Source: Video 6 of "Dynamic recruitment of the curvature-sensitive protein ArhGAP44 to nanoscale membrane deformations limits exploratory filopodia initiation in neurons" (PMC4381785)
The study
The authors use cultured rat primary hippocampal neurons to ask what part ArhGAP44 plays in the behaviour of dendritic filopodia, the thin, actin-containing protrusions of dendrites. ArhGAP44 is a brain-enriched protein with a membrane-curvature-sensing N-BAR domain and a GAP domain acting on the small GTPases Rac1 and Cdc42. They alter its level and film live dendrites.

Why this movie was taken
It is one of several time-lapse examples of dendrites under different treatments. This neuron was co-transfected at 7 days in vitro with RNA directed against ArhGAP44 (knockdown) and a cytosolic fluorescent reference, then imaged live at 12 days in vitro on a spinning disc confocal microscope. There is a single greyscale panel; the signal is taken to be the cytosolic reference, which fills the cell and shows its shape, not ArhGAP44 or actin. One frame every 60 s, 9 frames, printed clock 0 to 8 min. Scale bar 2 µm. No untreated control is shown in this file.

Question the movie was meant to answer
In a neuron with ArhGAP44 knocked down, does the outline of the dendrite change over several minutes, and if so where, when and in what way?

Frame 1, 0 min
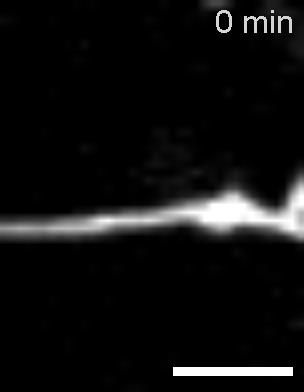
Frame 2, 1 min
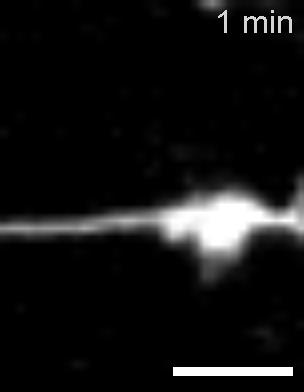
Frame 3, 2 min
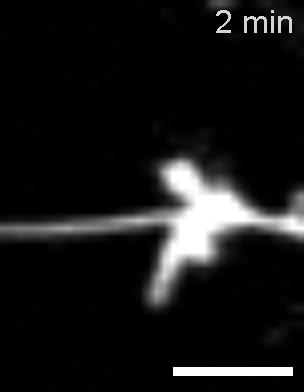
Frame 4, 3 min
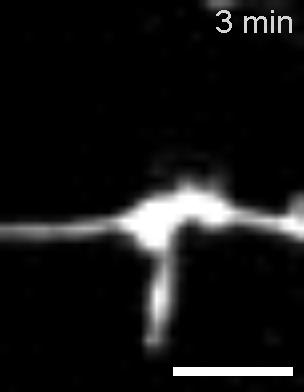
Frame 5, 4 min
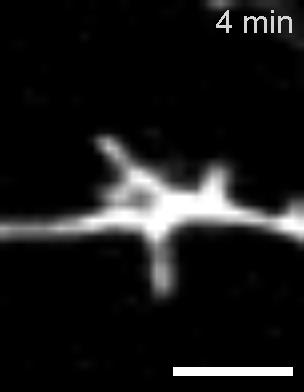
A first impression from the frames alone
The protrusive hub may be a travelling, growth-cone-like wave and not a fixed varicosity. Seen: the hub first lies near the edge swelling. It enlarges, sprouts broad bulges and then slender processes, and its centre shifts away from the edge swelling by roughly 1 µm between 0 and 4 min (by eye, about 0.3 µm/min). The leading margin moves more than the trailing margin. At 8 min the next bump rises farther along in the same direction, near where a hub of that speed would be. Established: migrating, actin-rich, growth-cone-like waves are known along neurites of cultured hippocampal neurons, mostly described in axons and young neurites. Inference: such a wave would join the bulging, the multiple filopodia, the transient widening and the smooth shaft left behind in one event. The smooth neurite at 7 min argues against continuous travel, so a wave that fades and re-forms, or two independent sites, remain possible.

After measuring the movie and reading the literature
Dendrite bulge shifts sideways, then collapses
In one neuron with less ArhGAP44, one bulge that sprouts fine processes shifted about 1.2 µm along its dendrite in 4 minutes and then shrank away; whether this was a short-lived travelling actin wave or one-sided spreading of a single bulge cannot be decided, because actin was not filmed.

Three tests that a wave claim needs cannot be run here: actin imaging, sampling faster than 60 s, and a set of control hubs. What can be measured is shape.

One swelling in one dendrite moves. Its excess width shifts from 3.85 to 2.59 µm between 0 and 4 min, about 0.33 µm/min. The centroid falls at every step from 1 to 4 min in 24 of 24 combinations of measure and baseline. Leaning filopodia do not explain it, because a band along the shaft gives the same shift, and axial drift is below half a pixel.

The leading margin advances about three times faster than the trailing one, so the structure widens to one side more than it translates. Then its wide part collapses, leaving a spur near the starting site. My earlier statement that the front simply retreats was too strong: from 4 to 5 min the centroid goes back in 21 of 24 settings, but the 10% front goes back in only 17, and a low-baseline tracker sees faint thickening continue forward to 6 min. At 7 min, shaft-matched baselines find nothing on the path, though they detect the small bump at 8 min, which lies near the extrapolated position.

Across six movies, 2 of 7 linked tracks moved more than 1 µm steadily: this one and a Rac1 hub in Video 8. The latter is ambiguous because two peaks merge. The right-hand hub of Video 4 stayed in place. There is therefore no clear repeat in five further movies, and nothing ties the shift to knockdown.

The paper treats such swellings as nodes where filopodia begin or abort. Figure 2-figure supplement 5D row 1 appears to print this event, flipped, to 300 s, without comment on movement. None of the figures viewed plots position along the shaft.

The nearest opened paper describes growth-cone-like actin waves in young hippocampal neurites at 2-3 µm/min, which widen the shaft and can be started by Rac1, sometimes only partly processive. Fly dendrites carry actin blobs at 1.4 µm/min. The present shift is four to nine times slower and short. What remains new is one measured, slow node shift in an older dendrite.

I favour one-sided spreading and collapse of a single node, then a separate node (58%), over an aborted wave (28%). Both mechanisms are inferred. Deciding test: F-tractin plus fill every 5 s, with kymographs of many nodes in control, knockdown and rescue; a wave needs front and rear moving together. Sound observation, modest news.

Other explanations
1. Aborted or partly processive growth-cone-like wave, about 28%. For: directional shift, broad lobes then filopodia, widening, smooth shaft behind; local Rac1 activation gave 5 fully and 5 partly processive waves in 18 trials in young neurons. Against: 0.33 µm/min against 2-3 µm/min and 1.4 µm/min for fly dendritic actin blobs; rear lags; wide part collapses.
2. One continuous wave including the 8 min bump, about 8%. For: position within about 1-2 prediction SD; residual thickening in a minority of analyses. Against: nothing on the path at 7 min with shaft-matched baselines. A patch that does not alter the fill cannot be excluded.
3. Passing organelle or cargo swelling, about 3%. Against: lobes, filopodia, excess area from 0.2 to 1.4 µm².
4. Drift or display artefact, about 3%. Against: axial drift at most 0.4 px; stable across thresholds.

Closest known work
Nearest opened: PMC4805541 (passages read): growth-cone-like actin waves in rat hippocampal neurites at DIV1-2, 2-3 µm/min, widening the shaft; Rac1 activation starts full or partial waves. Same: shape, widening, Rac link. Differs: age, speed, distance, actin imaged.
PMC6168249 (opened, passages): fly dendritic actin blobs, 1.4 µm/min, both directions, stall before branches; cites Ruthel and Banker 1999 for waves to dendrite ends in hippocampal cultures (original not opened). Same: moving dendritic patches linked to protrusions. Differs: species, speed, marker.
PMC5372798 (opened, passages): wave rates at 1-3 DIV, fewer in dendrites than axons.
PMC4381785 (source, opened): same event shown as a node; drift not measured.
PMC5741660, PMC6669925: abstracts only.
Left as new: a measured, slow, 1.2 µm shift of a filopodia-forming node in one DIV12 knockdown dendrite. Moving protrusive structures in neurites, and in dendrites, are already known.

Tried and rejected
- Plain 'front retreats' claim from my first version: narrowed, since 7 of 24 settings show the 10% front advancing at 4-5 min and a low-baseline tracker shows continued shift. Low baselines come from frames where the left shaft is dimmer, so I weight them less, but they are not excluded.
- Whole-field centroid slopes for Video 4 shaft (-0.49 µm/min) and Video 7 (-0.21 to -0.36) in a check look like travel. Not accepted: they mix separate sites. Direct hub masking in Video 4 gave no net travel, and the linked Video 7 track gave net -0.54 with path 2.81.
- Video 8 track, -1.44 µm: not counted as a repeat because two peaks merge, but reported.
- Linked tracks merge neighbours, so path lengths are approximate.
- One script stopped at its strictest setting, where frames held no hub.
- Actin Video 12 could not be opened (limit of five movies used).

